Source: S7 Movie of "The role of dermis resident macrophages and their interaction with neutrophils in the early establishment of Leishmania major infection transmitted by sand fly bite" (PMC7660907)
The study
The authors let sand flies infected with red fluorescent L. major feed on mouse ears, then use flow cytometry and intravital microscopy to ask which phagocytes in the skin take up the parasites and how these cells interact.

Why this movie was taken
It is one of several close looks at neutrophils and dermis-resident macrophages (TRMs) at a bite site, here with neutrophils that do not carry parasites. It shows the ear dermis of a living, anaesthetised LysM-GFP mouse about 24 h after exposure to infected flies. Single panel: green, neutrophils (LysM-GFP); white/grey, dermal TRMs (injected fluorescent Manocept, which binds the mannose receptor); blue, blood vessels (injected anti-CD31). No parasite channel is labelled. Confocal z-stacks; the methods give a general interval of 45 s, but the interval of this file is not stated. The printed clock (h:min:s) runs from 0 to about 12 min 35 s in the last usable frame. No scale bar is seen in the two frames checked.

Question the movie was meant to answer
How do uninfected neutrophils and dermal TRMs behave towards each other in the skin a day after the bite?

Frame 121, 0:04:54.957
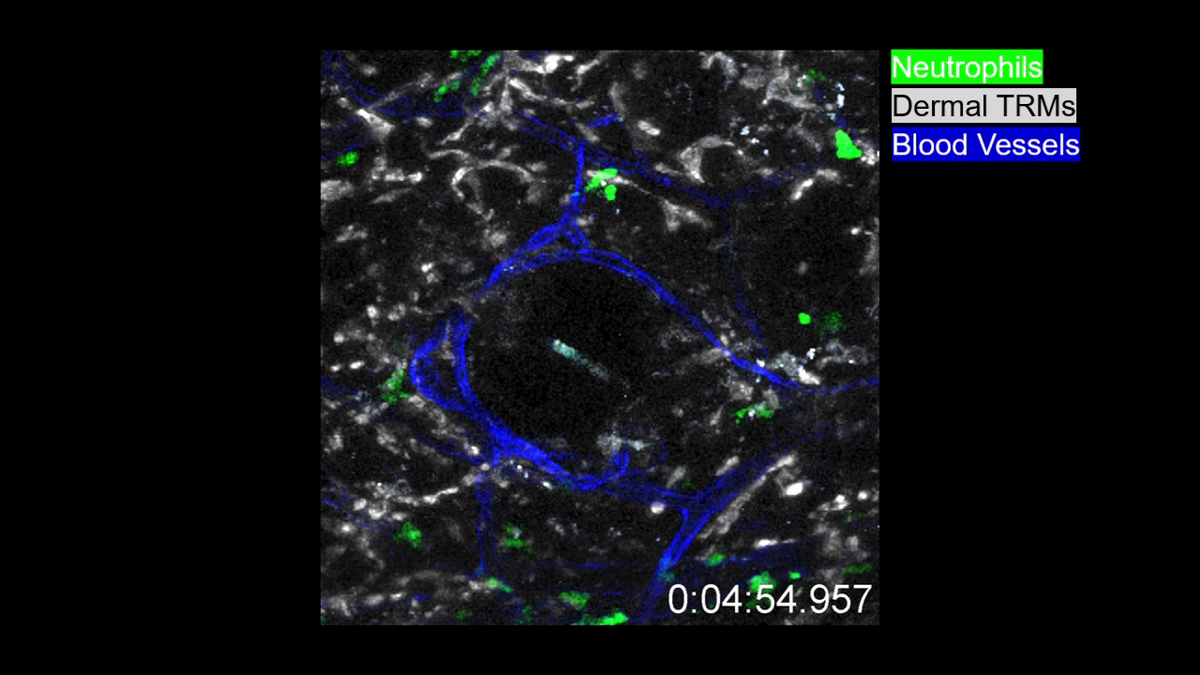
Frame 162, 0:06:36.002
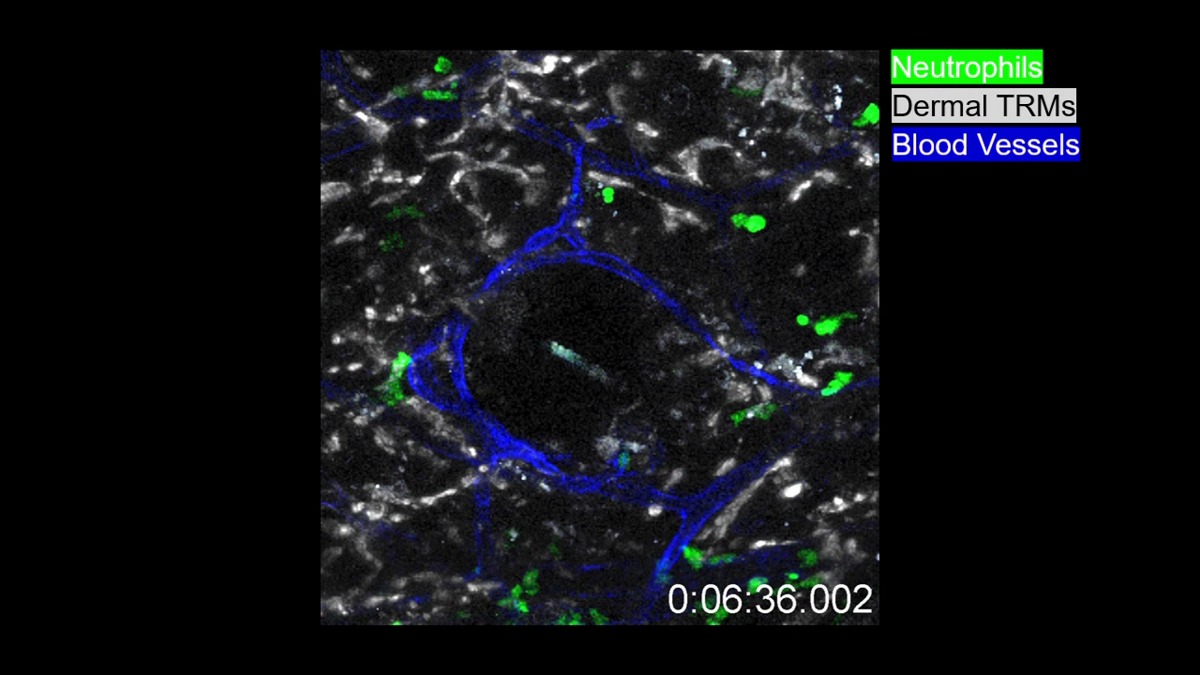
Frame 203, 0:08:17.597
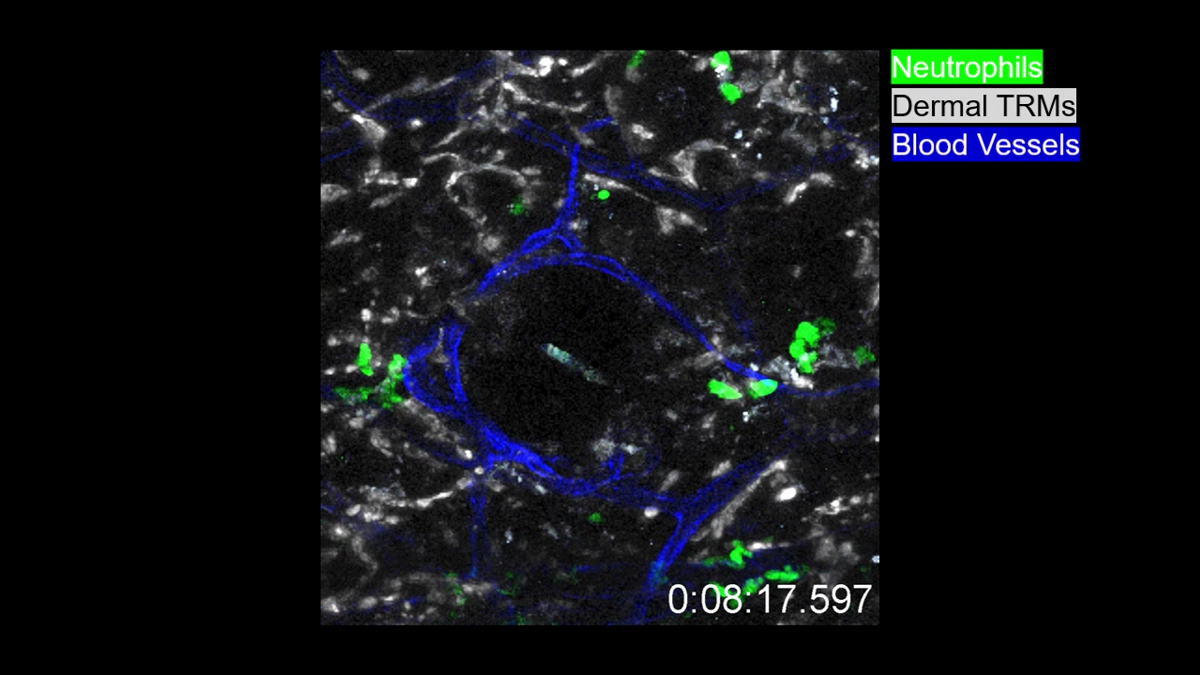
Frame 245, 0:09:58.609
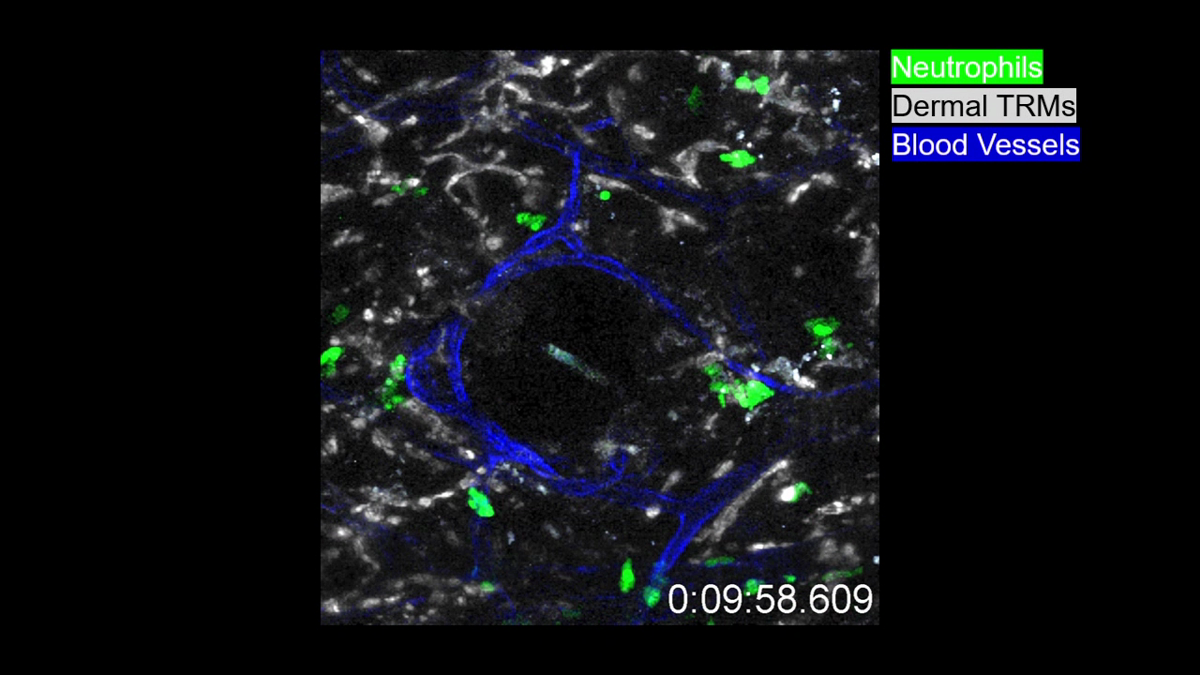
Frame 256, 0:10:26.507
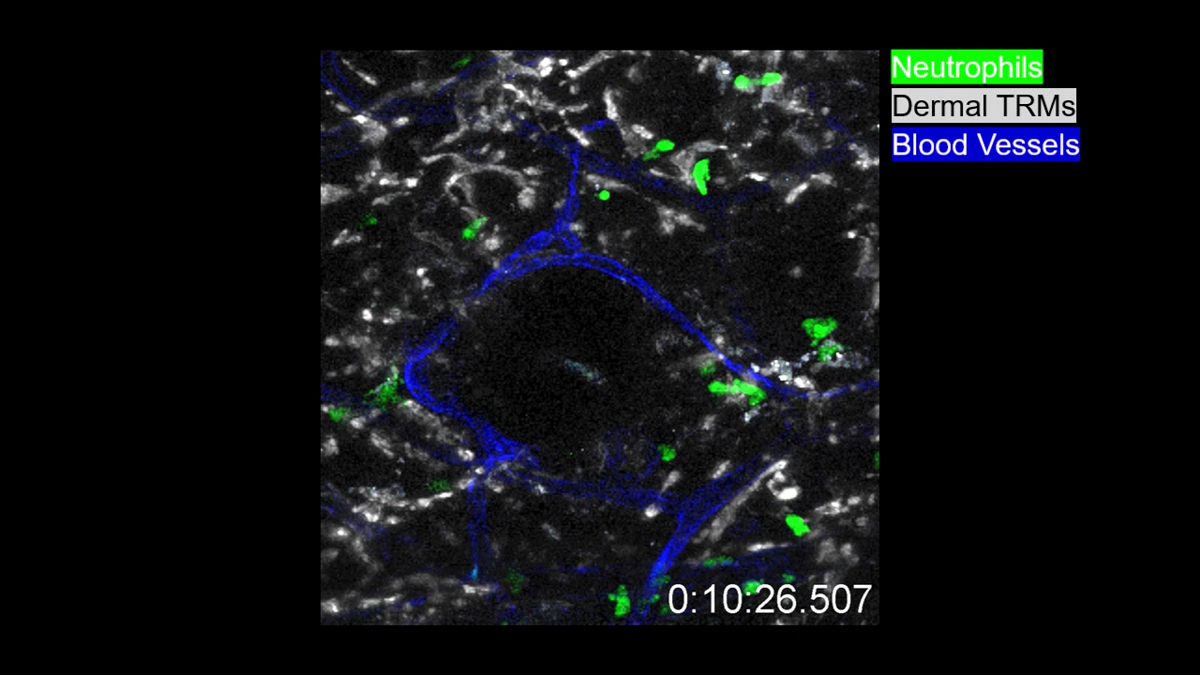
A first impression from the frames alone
Two arrested neutrophils each leave the same pair of remnants: a dim ragged patch and one compact, GFP-bright sphere. Seen: across the follicle, a motile neutrophil gives way to a dim ragged patch at about 4:08-4:18, with one small bright body beside it by 4:27-4:36. At the upper process, an arrested neutrophil splits into lobes; the larger lobe fades around 5:22-5:59 and one small rounded bright body remains. Both bodies stay still for minutes. The notes treat these as separate events, but the shared outcome is notable. Established: LysM-GFP is soluble, so a compartment that has lost membrane integrity should lose signal while a sealed one keeps it. Inference: the cell may partition into a leaky ghost and a sealed fragment, such as an apoptotic body or anuclear cytoplast, as one form of in-tissue neutrophil death. Only two cases are seen, and a second cell or a depth change could imitate either.

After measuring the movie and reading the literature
Some stopped neutrophils leave a bright ball
In bitten mouse skin, four neutrophils that were followed stopped and then spread, dimmed or broke up, and a small bright round body stayed for minutes at two of the four sites, which looks like ordinary neutrophil break-up, although no dye in the movie tests for death.

No dye in this movie tests death, membrane leak or DNA, and no z-stack is available, so the mechanism is inferred throughout. What is seen: of four arrested neutrophils that I traced at this day-old bite site, a compact bright body remains at two. The claimed pair, dim patch plus sphere, is complete in only one of four.

Across the follicle, a crawling neutrophil rounds up at 239 s and one volume later is a dim ragged patch, with at least 54% of displayed green gone within 18 s and a larger outline. Macrophage signal is stable. Two volumes later a saturated sphere appears about 25 px away. An arm of weak green had grown toward it first, with nothing on the opposite side. Against a common origin, the sphere was unseen for two volumes, patch plus sphere is brighter than the patch just before, and the arm could be patch shape. I put common origin at 65%.

At the upper process the order is reversed. A cell splits at about 221-230 s; its upper lobes fade to under 2% by 405 s and leave no lasting patch, while a two-ball lower body holds its green and later loses one ball. Here one origin is seen directly.

The other two cells leave no sphere. One mostly spreads at first, then fades over 90 s. The other arrives dim, spreads, and keeps its total green after the first volumes. These two count against a general leak and against a fixed death programme.

The simplest account of the two spheres is fragmentation, with a piece that keeps GFP. Macrophage capture remains a good account of dimming at the three sites that lie on macrophages; it is the authors' reading, and Fig 4C circles those three, including the split lobes. The follicle event and the lasting spheres are not mentioned in the passages read.

Two follicle-site events stay unexplained. A passing neutrophil covers the sphere, which is gone afterwards; uptake or displacement would look alike. Neutrophils gather nearby, but bright area rises elsewhere too, so the remnant is not shown to attract them.

None of three other movies opened gives a clear repeat. Nearest known is apoptotic break-up of GFP neutrophils in mouse lymph node with recruitment of neighbours; zebrafish pioneer neutrophils throw out larger, DNA-containing balloons. What is left as new is a skin example, two cells, of uneven green retention during break-up.

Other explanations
(1) Macrophage capture with GFP quenching or digestion, the authors' reading of U, L and B: about 40% as the cause of dimming at those three; compatible with fragmentation. For: remnants lie on Manocept-positive cells, and L fades over about 90 s. Against: B keeps its total; F lies mostly above the macrophage area and collapses in one interval. (2) F sphere is a separate body or cell entering from another depth: about 35%. For: sudden full brightness, signal excess. Against: arm seen first, fixed for about 200 s, small (about 150 against about 500 px). A z-stack would decide; not available. (3) NET-like release with balloon or anuclear cytoplast: about 10%. For: rounding, sudden spread, nearby gathering. Against: no DNA label; the ball does not crawl. (4) Local depth change of the dimmed cells, display or splicing: about 10% for any one dimming, under 5% for all; field-wide focus and bleaching are argued against by checks. (5) One shared ghost-plus-sphere programme as the first reader proposed: about 5%; the pair is complete in 1 of 4 cells and the order differs.

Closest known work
Nearest: PMC10948145 (passages opened), mouse GFP neutrophils in lymph node in vivo with blebbing, apoptotic bodies, disruption and recruitment of neighbours. Same: live fragmentation of GFP neutrophils. Left as new: the site (ear dermis after sand fly bite) and the uneven retention of green, in 2 cells. PMC8298094 (passages opened): zebrafish pioneer neutrophils round up, cytoplasm stretches and buds, balloons are thrown out with debris, swarms form. Differs: balloons larger than neighbouring cell bodies and DNA-containing; pioneers not apoptotic. PMC7372224 (passages opened): dying zebrafish neutrophils lose GCaMP signal then take up propidium iodide; supports reporter loss at death. PMC10787834 (passages opened): review, neutrophils engulf dead neutrophils; precedent if the F sphere was eaten. PMC13105093 (preprint, passages opened): anuclear cytoplasts after vital NETosis; no crawling cytoplast here. PMC9190083 (opened): returned passages not informative. PMC4529131: not available. PMC7660907: source paper, passages opened.

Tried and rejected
Splices and repeats: 83 real volumes, the rest repeats. Field-wide focus or bleaching: macrophage signal stable, drift slow. Same outcome in all: L and B have no sphere. Same order at both sites: reversed. Leak in all four: B keeps its total after v22, L first spreads. Swarm caused by the F remnant: bright pixels near F rise 100 -> 1,433 (v38-v54) but the rest of the field also rises 2,085 -> 2,936 and later 4,108, and the 75 px circle includes the macrophage cluster and part of B's surroundings, so cause is not shown. Engulfment of the F sphere: saturation hides cargo and displacement is possible. The first crop of U had wrong coordinates, redone in a check. The static-green census also picks up the hair shaft and bottom edge, so no rate was drawn. The compact-body census found one further, smaller body (51 px) at the bottom edge, not traced. No scale bar, so no physical size.

